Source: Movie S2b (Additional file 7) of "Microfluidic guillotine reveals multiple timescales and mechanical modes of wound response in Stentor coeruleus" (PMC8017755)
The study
The authors cut living Stentor cells lengthwise by flowing them against a blade in a microfluidic "guillotine", then follow how the cell fragments respond. Some cells are treated with chemicals meant to block cilia or contractile fibres; others are untreated controls.

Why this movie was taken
It is one of a set filming the membranellar band, the dense band of cilia around the front (feeding) end of the cell, before and after wounding and with or without drugs. This one shows an untreated control cell after wounding in the faster-flow, more severe cutting regime. The time since the cut is not stated. Single panel, transmitted light, no fluorescent marker, 20x objective, high-speed camera recording at 5000 frames per second. The printed clock runs from 0.2 to 199.6 ms over 480 frames (about 0.4 ms per movie frame on average). Scale bar 50 µm.

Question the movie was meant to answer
What do the cilia of the membranellar band do, over time and along the band, in a wounded, untreated cell?

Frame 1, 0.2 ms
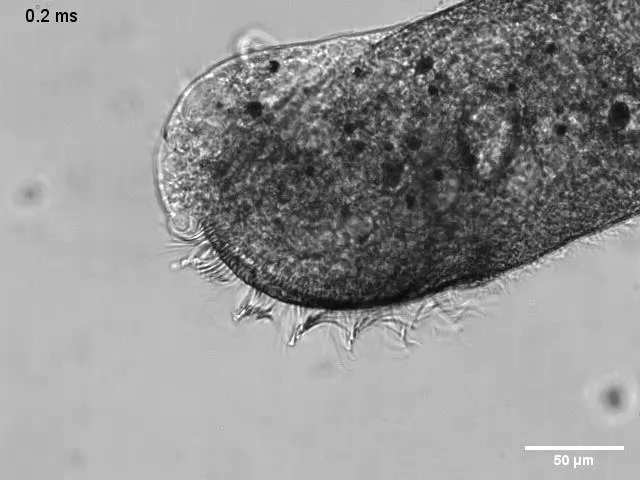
This Stentor cell drives its feeding current with the membranellar band, a row of membranelles, each a plate of closely packed cilia that beats as one unit. In other Stentor, membranelles beat about 16–21 times per second with a small phase lag, so metachronal waves travel along the band at nearly 0.6 mm/s and draw water and prey toward the mouth (PMC7017328). Dynein motors power each stroke, while hydrodynamic and basal coupling probably help set the lag. The recording tests whether beating and coordination persist along the band after severe cutting.

The band appears to be organised for metachronal beating: along the curved margin, cilia converge into four or so pointed crests about 25–30 µm apart, separated by spread, bent cilia, as expected when successive membranelles are caught at different phases. The striated cortex beneath the front of the band probably marks the rows of membranelle bases. Finer body cilia fringe the flank behind it.

The rounded, clear front edge carries only a small dark bundle and a few fine cilia. Two loop-like outlines, one at the front end of the row and one on the opposite side, are probably tightly curled ciliary tufts rather than wound blebs. The site of the cut is not identified, and part of the band may lie out of focus. A single frame cannot show wave direction or beat rate.

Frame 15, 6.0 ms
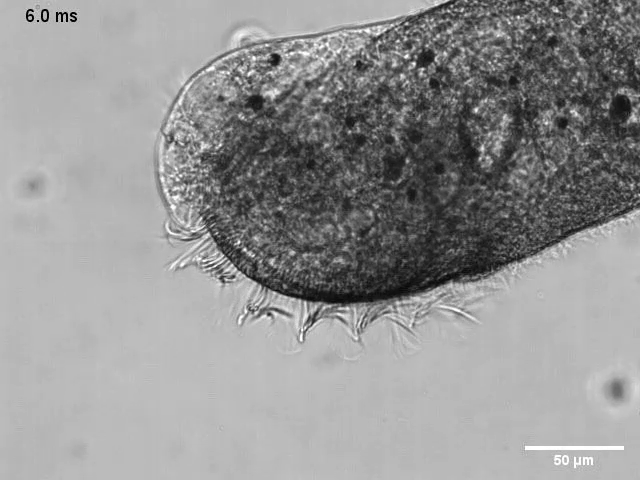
The membranellar band is beating as a coordinated wave, so severe cutting has not abolished dynein-driven bending or phase coupling in the part of the band visible here. The crests travel steadily along the margin, away from the front end and toward the flank, the two clearest moving about 3–4 µm in 5.8 ms while keeping roughly the same spacing. The wave therefore travels at about 0.5–0.7 mm/s. If that speed holds, each membranelle would beat about 20 times per second, though little more than a tenth of a cycle has been seen.

Individual cilia change shape as the crests pass: fine, curved cilia swing out beyond the crest tips, and toward the flank a membranelle extends into a long, slanted bundle. At the front of the row, the curled tuft begins to unbend, while cilia just behind it straighten into long bundles. On the clear front edge, the small dark bundle swings inward across the margin, so cilia there move too.

The cell body neither contracts nor shows clear internal flow; distant particles drift the same way by a similar amount, so its small displacement is mostly field motion.

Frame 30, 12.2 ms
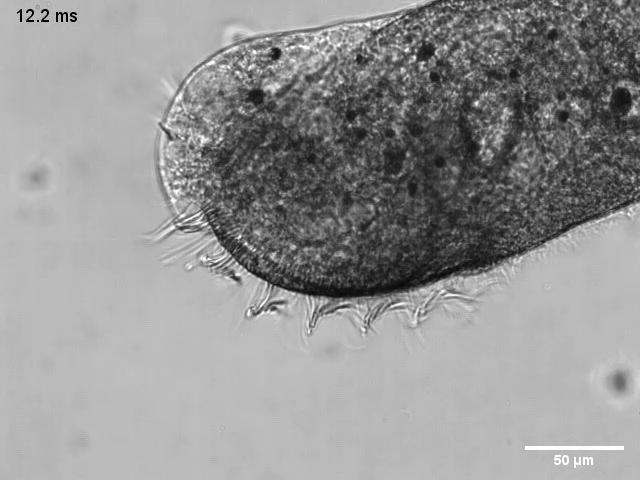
The membranellar band carries its wave on without faltering. The main crests advance about another 3–4 µm toward the flank relative to the cell, so the speed stays near 0.5–0.7 mm/s, consistent with roughly 20 beats per second, although only about a quarter of a cycle has now passed.

Membranelles at different places are in different parts of their stroke, as a metachronal phase lag predicts. At the front end of the visible row, cilia that were curled tightly unbend progressively into long, straight bundles. Toward the flank, the extended slanted bundle bends and draws in, while a sharper crest forms just ahead of it. Dynein activity probably alternates between sides of each axoneme to drive these bends, but the frames cannot securely separate power from recovery strokes.

On the clear front edge, the dark bundle settles into a short, hooked rod with fine cilia beside it. It may belong to a part of the band crossing the focal plane.

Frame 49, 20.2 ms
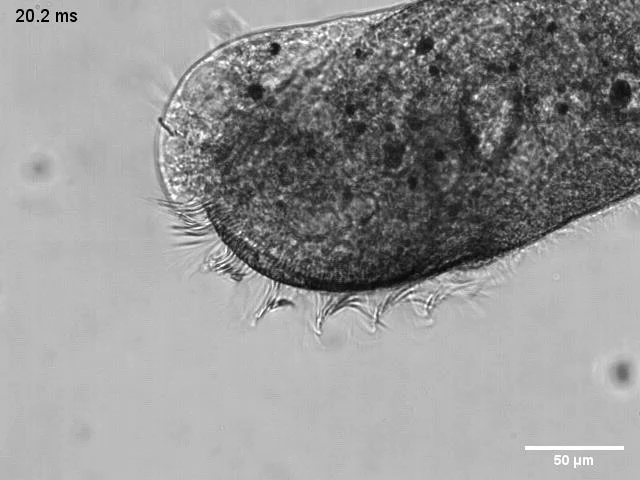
The membranellar band keeps its metachronal rhythm and has now covered roughly a third of a wavelength since the start. Relative to the cell body, its main crests move another 3–4 µm toward the flank in 8 ms and stay about 26–29 µm apart. That is about 0.4–0.55 mm/s, or close to 18–20 beats per second if the pattern repeats.

At the front end of the row, the long bundles first reach full extension, near 16 ms, then sweep toward the front pole, opposite to the wave's travel, and separate into fine, curved cilia. Their tips travel some 15 µm, mostly in the last 4 ms. A fast swing of extended cilia is what a dynein-driven power stroke should look like. In developing Stentor bands, however, membranelles beat across the direction of the wave (PMC7017328), so much of this stroke may run in depth, and the view shows only its projection.

The tuft on the opposite side opens from a tight curl into a fan of fine cilia, so cilia there beat as well. The cytoplasm shows no flow or contraction.

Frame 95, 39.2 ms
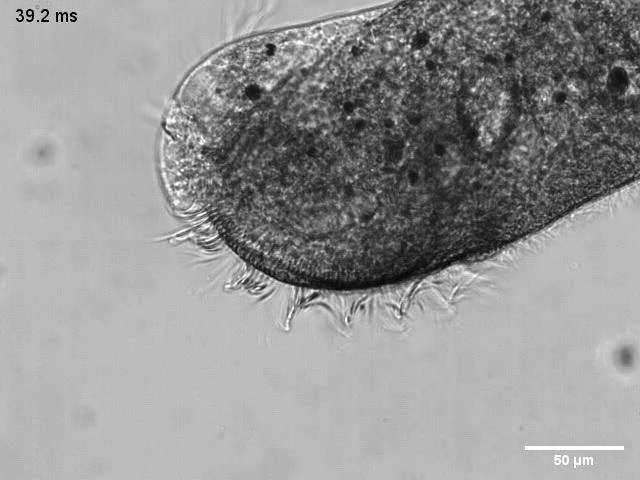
The membranellar band has now carried its crests through roughly three quarters of a wavelength since the start. Over these 19 ms they advance about 9–11 µm toward the flank, up to 13 µm nearest the front, while staying 27–30 µm apart. That is about 0.5–0.55 mm/s along most of the band, or roughly 18–20 beats per second.

At the front of the row, cilia swept toward the pole curl tightly for about 10 ms. A different bundle, several micrometres behind the one that swung at 16–20 ms, then unfolds over the last 6 ms or so. This membranelle is probably about half a cycle out of step with the first, as expected along a metachronal wave. The ciliary tuft on the opposite side lengthens into a fan, while the short dark rod on the front edge stays still.

A small particle beside the flank moves rearward about 9 µm, or some 0.35–0.4 mm/s after allowing for the drift of distant particles, so the cilia are probably moving water along the flank. The body now departs from that drift: distant particles move about 8 µm while the front shifts nearly 3 µm the other way and the body pivots just over 2° toward the band side, perhaps from ciliary thrust or local flow. No contraction is visible.

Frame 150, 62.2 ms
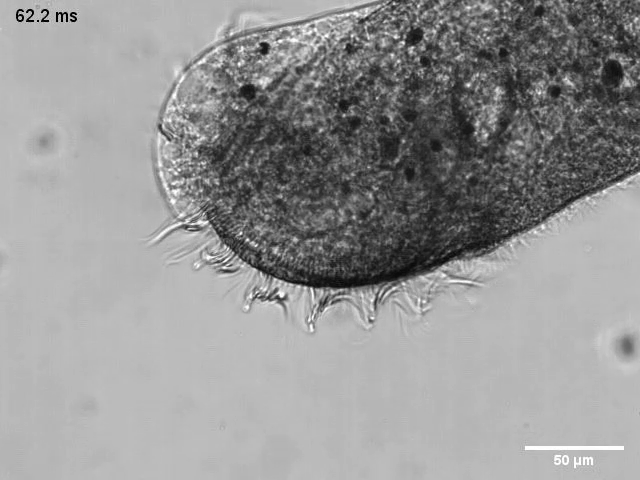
The membranellar band keeps its metachronal rhythm. Relative to the body, the main crests advance another 12–13 µm, a little under half a wavelength, at a steady 0.5–0.6 mm/s with spacing near 30 µm. This again implies about 18–20 beats per second.

At the front end of the row, two bundles extend one after the other by about 46 ms and curl back. Cilia closer to the pole then unbend until one membranelle projects as a thick bundle toward the front pole. It now has the form and position of the bundle seen near 13 ms, so one full beat there takes about 50 ms, matching the crest rate. The extensions around 38–46 ms belong to membranelles behind it, roughly half a cycle out of step. The opposite tuft folds from an upright fan toward the surface.

The flank particle moves another 11 µm rearward relative to the cell, though only about 0.3 mm/s relative to distant particles, still consistent with ciliary pumping. Meanwhile the body slips forward about 2–3 µm and pivots roughly 1°, probably partly from ciliary thrust, though ambient flow also moves distant particles. The cell shows no contraction or cytoplasmic streaming.

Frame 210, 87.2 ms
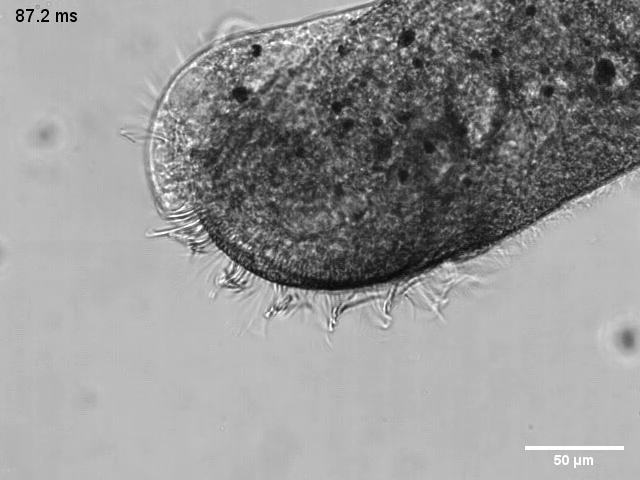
The membranellar band keeps driving crests toward the flank at an unchanged pace. Relative to the body they advance 11–14 µm in 25 ms, nearly half a wavelength, or 0.45–0.6 mm/s. At 26–32 µm spacing, that implies about 18–20 cycles per second. The curled cilia near the front of the row travel rearward and sharpen into a new crest, so the wave passes continuously between membranelles.

At the front of the row, the polar bundle straightens toward the pole by 66 ms, 50 ms after its extension at 16 ms, then folds back by about 75 ms and stays curled. The bundle that extends by 87 ms lies behind it and repeats its own extension near 38 ms. The two membranelles thus keep the same period and remain roughly half a cycle apart.

The dark rod on the front edge, which had rested since about 12 ms, unfolds past the margin from about 75 ms, reaching some 15 µm with a hooked tip. It is clearly motile and may belong to the band's continuation across the focal plane, though its long rest sets it apart from the visible row.

The body slips forward about 4 µm without contracting, while distant particles drift differently, favouring ciliary thrust over shared field motion.

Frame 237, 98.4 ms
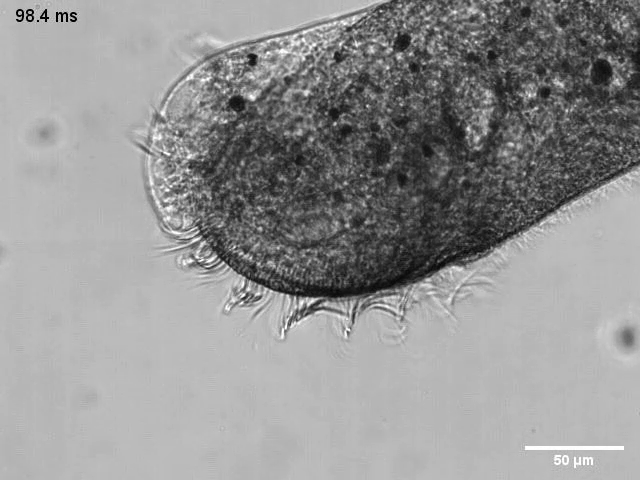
The membranellar band keeps beating in a coordinated wave. Relative to the body, the main crests advance about 6–7 µm toward the flank in 11 ms (0.5–0.6 mm/s). With spacing near 30 µm, that is again about 18–20 cycles per second, so the rate has stayed steady through the first 100 ms. Cilia between the two sharpest crests now bow into continuous arches, as expected from a graded phase lag between neighbouring membranelles.

On the front edge, the hooked bundle straightens by about 93 ms, splays into fine cilia, and then gives way to short dark bundles, with another emerging nearby. This completes an extension and return that looks like one beat, probably of a continuation of the band.

The front of the body swings about 6 µm toward the band side, a pivot of nearly 2°, while distant particles stay nearly still. The cell itself is therefore turning, probably through uneven ciliary thrust. A striated oval inside the front becomes clearer, perhaps because the cell also rolls slightly; no contraction is visible.

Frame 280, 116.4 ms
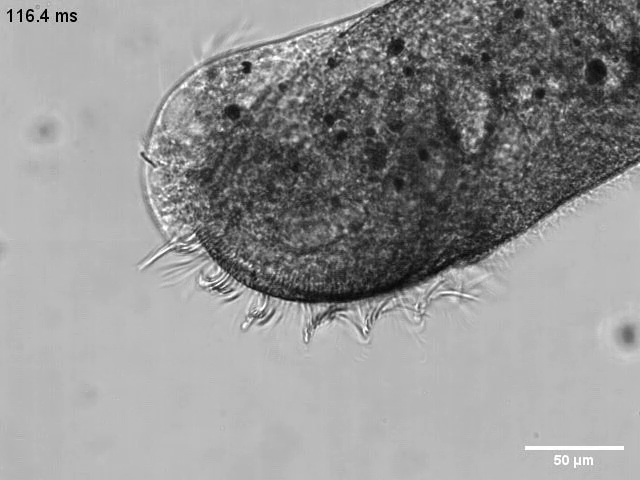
The membranellar band sustains its wave: the main crests advance 9–11 µm toward the flank relative to the body in 18 ms (0.5–0.6 mm/s) with spacing near 30 µm. This again implies roughly 18–20 cycles per second, so the pace has not changed.

At the front of the row, curled cilia straighten into a bundle by about 104–108 ms. Cilia closer to the pole are then still hooked, and they unfold into a thick, straight bundle by 116 ms, about 54 ms after the same place last showed it, at 62–63 ms. Adjacent membranelles therefore extend in sequence, each on the same slow cycle as the crests.

The opposite tuft rises from the surface, stands upright around 108–111 ms, then leans rearward, a beat-like sequence. The front-edge bundles retract or leave focus, leaving one short dark rod in its former resting position.

The body slips forward about 3 µm and pivots another degree or so toward the band side while distant particles barely move, consistent with ciliary thrust. No contraction is visible.

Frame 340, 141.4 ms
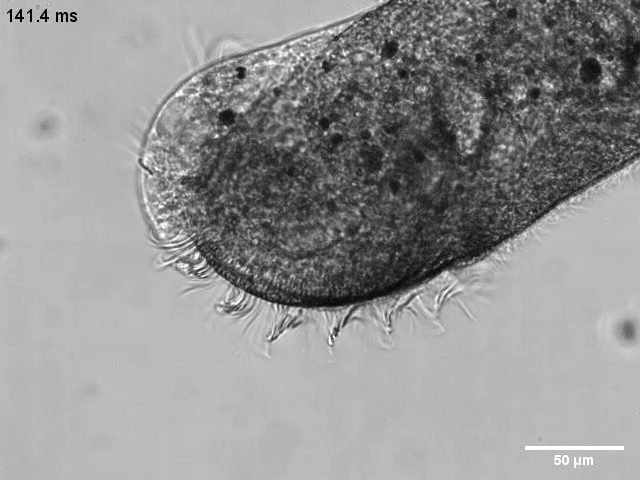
The membranellar band keeps its wave running, carrying the main crests another 11–14 µm toward the flank relative to the body in 25 ms (0.45–0.55 mm/s). At 26–30 µm spacing, that is a little under half a wavelength, or about 18–20 cycles per second, and the phase order holds.

The bundle nearest the pole shows the clearest stroke asymmetry so far. Its tip swings about 13 µm toward the pole within 4 ms, still nearly straight; its cilia then splay, fold by about 129 ms and stay curled. This suggests a rapid power stroke and slower recovery, although depth is unseen. It has not fully re-extended after 25 ms, as expected for a cycle of about 50 ms.

On the opposite side, the leaning tuft folds into an arch, while a second, narrower bundle in front of it rises from about 123 ms and stays upright, so neighbouring cilia there are also out of step. The short dark rod on the front edge stays put. The body slips forward about 3 µm and pivots about 1° toward the band side, without contracting.

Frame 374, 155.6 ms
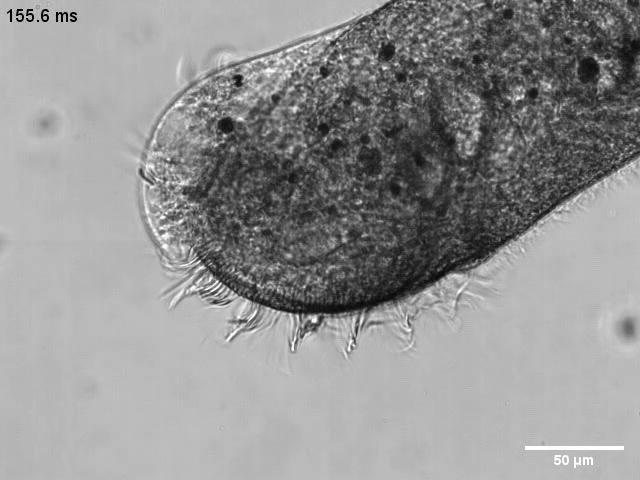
The membranellar band carries its wave on at a steady pace: the main crests advance 7–8 µm toward the flank relative to the body in 14 ms (0.5–0.55 mm/s) and stay 26–32 µm apart. That again implies about 18–20 cycles per second.

The wave renews itself at the front of the row. There, a tightly curled tuft unbends gradually over the whole interval into a new crest, its tip reaching some 15 µm farther out. Closer to the pole, one bundle extends by about 143 ms and another just behind it by 148–151 ms. This pair last extended near 88 and 95–97 ms, so each returned after about 55 ms, in agreement with the crests. The bundle nearest the pole, extended at 116 ms, is still curled.

On the opposite side, the upright bundle bends down toward the surface beside the arched tuft. The short dark rod has moved only with the body for about 50 ms, a full band period, although it unfolded around 75–98 ms. It therefore probably beats more slowly than the band. The front pivots about 5 µm toward the band side, about 1.5°, without contracting.

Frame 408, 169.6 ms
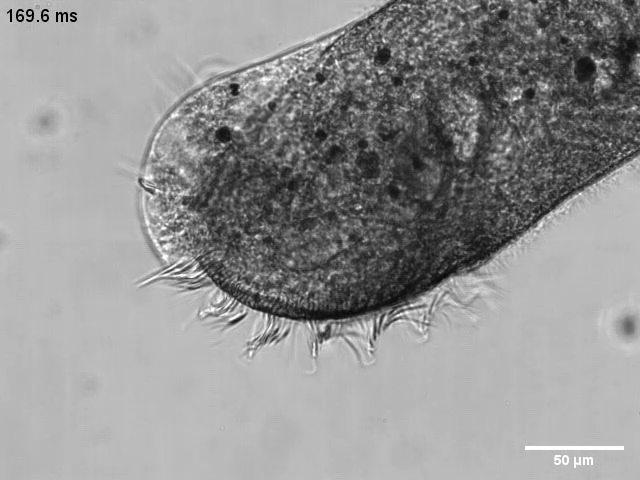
The membranellar band keeps its metachronal rhythm. The main crests advance 6–8 µm toward the flank relative to the body in 14 ms (0.45–0.6 mm/s), staying about 28–31 µm apart, which again implies about 18–20 cycles per second.

At the front of the row, the slanted bundle splays and draws back into curled cilia. Closer to the pole, other cilia unfold into a straight bundle by about 165 ms, which then swings several micrometres toward the pole, still nearly straight. Its form and position match the bundle extended at 116 ms, so one full beat there takes about 50 ms (near 20 per second). The same bundle extended near 16, 66 and 119 ms, so the beat has stayed regular.

On the opposite side, the tuft opens into a fan of fine cilia, while the short dark rod still only follows the body. The front swings about 6 µm toward the band side, a pivot of nearly 2°, as distant particles stay almost still, consistent with uneven ciliary thrust. No contraction is visible.

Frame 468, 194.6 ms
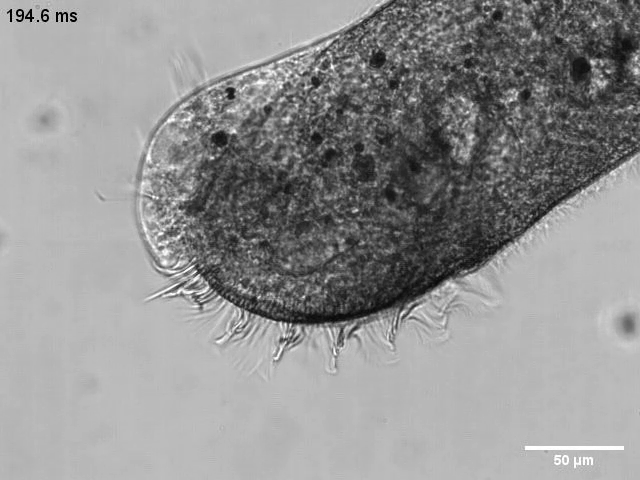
The membranellar band keeps its wave running: the main crests advance another 11–14 µm toward the flank relative to the body in 25 ms (0.45–0.6 mm/s). With spacing near 28–29 µm, that is nearly half a wavelength, or roughly 18–20 cycles per second.

At the front of the row, the straight bundle splays within about 4 ms and its cilia stay tightly curled until about 186 ms. A slanted bundle then extends by 191–195 ms, while cilia closer to the pole remain hooked. The matching bundle extended near 143 ms, so its beat takes about 50 ms, the same as the polar bundle and close to the crest rate.

The short dark rod on the front edge unfolds from about 175 ms and lengthens into a thin, hook-tipped process some 20 µm long. It last unfolded from about 75 ms in the same way, so it repeats after about 100 ms, roughly twice the band's period. Because the rod stayed visible at rest in between, these cilia probably do beat more slowly than the band, although only two extensions are recorded.

The opposite tuft folds and rises again. The body slips forward about 3 µm and pivots less than half a degree without contracting.

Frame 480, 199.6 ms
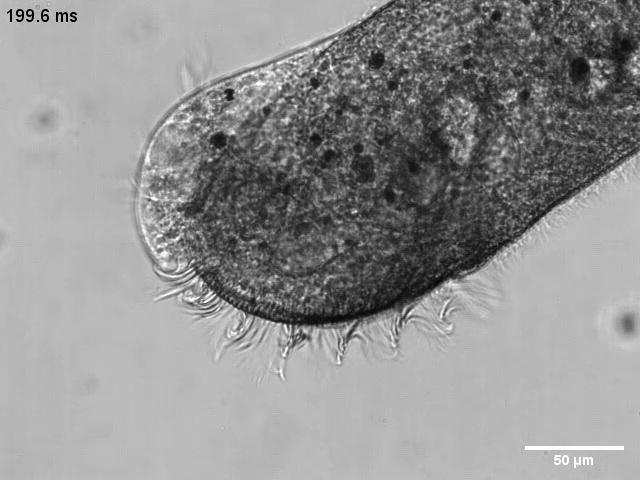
The membranellar band is still carrying its wave as the recording ends: the main crests advance 2–3 µm toward the flank relative to the body in 5 ms (0.45–0.6 mm/s), staying about 28–29 µm apart. Over 200 ms the band has run nearly four cycles without losing phase order, so dynein-driven beating and coordination persist in the visible stretch of this wounded cell. Its pace of 18–20 beats per second falls within the 16–21 reported for other Stentor (PMC7017328), but this recording alone cannot show whether it is normal for this cell.

At the front of the row, the slanted bundle splays and draws back while the one just behind it extends, repeating the paired sequence seen before. Toward the flank, bent cilia gather into a sharper crest as the wave arrives.

The hook-tipped process on the front edge straightens by about 197 ms and then fades from view, as it did after straightening near 93–98 ms, so it is probably ending its slow stroke. The opposite tuft stays upright and splays into fine cilia; the body does not contract.

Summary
The membranellar band of this wounded Stentor worked as a chain of dynein-driven ciliary plates beating slightly out of step. That phase lag gathered cilia into crests 26–32 µm apart, which travelled from near the front pole toward the flank at a steady 0.45–0.6 mm/s, somewhat faster (about 0.7 mm/s) nearest the front. The beat recurred every 51–55 ms, or 18–20 cycles per second, giving nearly four cycles over 200 ms. The crests kept their order throughout (0.2, 20.2, 98.4, 155.6 and 199.6 ms).

At the front of the row, membranelles extended, swept toward the pole, splayed, curled and re-extended, renewing the wave. The polar bundle extended near 16, 66, 119 and 169 ms; a bundle just behind it extended near 38, 88, 143 and 193 ms. The two share a period of about 51 ms and stay roughly half a cycle apart. Cilia on the front edge and opposite side also moved, some of them more slowly.

The cell pivoted toward its band side without contracting: two internal landmarks stayed the same distance apart to within about 1%. No visible change in cytoplasmic organisation accompanied the beating.

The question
This movie answers the question partly. In the visible stretch, membranelles in the untreated wounded cell beat rhythmically, and a metachronal wave runs along the band throughout. Comparing 0.2, 20.2 and 98.4 ms shows travelling crests with maintained spacing; 155.6 and 199.6 ms show the pattern persisting. The repeated polar extensions give the best single-membranelle period, though identity was inferred from position.

Published Stentor bands beat at 16–21 per second with waves near 0.58 mm/s (PMC7017328), so this cell lies in that range. The unwounded control cell filmed for the same study beats at about 24 per second, with similar orderly crests. One cell of each kind cannot show that wounding slowed the beat: this cell was not filmed before cutting, the cut site and time are unknown, and much of the band is out of view or focus.

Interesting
1. Membranelles near the pole swing fast toward it (16–20 and 116–120 ms), yet a flank particle moved rearward at about 0.3–0.4 mm/s relative to distant particles. The visible swing may be only a projection of a power stroke directed across the band, as reported in developing bands (PMC7017328), or body cilia may drive the flank flow. Confidence is moderate for the mismatch and low for its cause. Particle tracking with two-plane imaging could separate these.

2. The body pivots about 12° between 0.2 and 199.6 ms. Distant particles share a nearly uniform translation, which cannot by itself explain rotation. Uneven ciliary thrust is plausible, but local flow or posterior attachment could contribute. The pivot is certain; its cause is not. Comparing cells with cilia blocked would test this.

3. The hooked front-edge process extends around 75–98 and 175–198 ms and rests in view between, so it repeats after about 100 ms, roughly twice the band's period. It could be part of the band beating every second cycle, perhaps after damage, or separate cilia with their own slow rhythm. The repeat is clear but seen only twice, and confidence in its cause is low; longer recording with volumetric imaging and basal-body labelling would distinguish these.

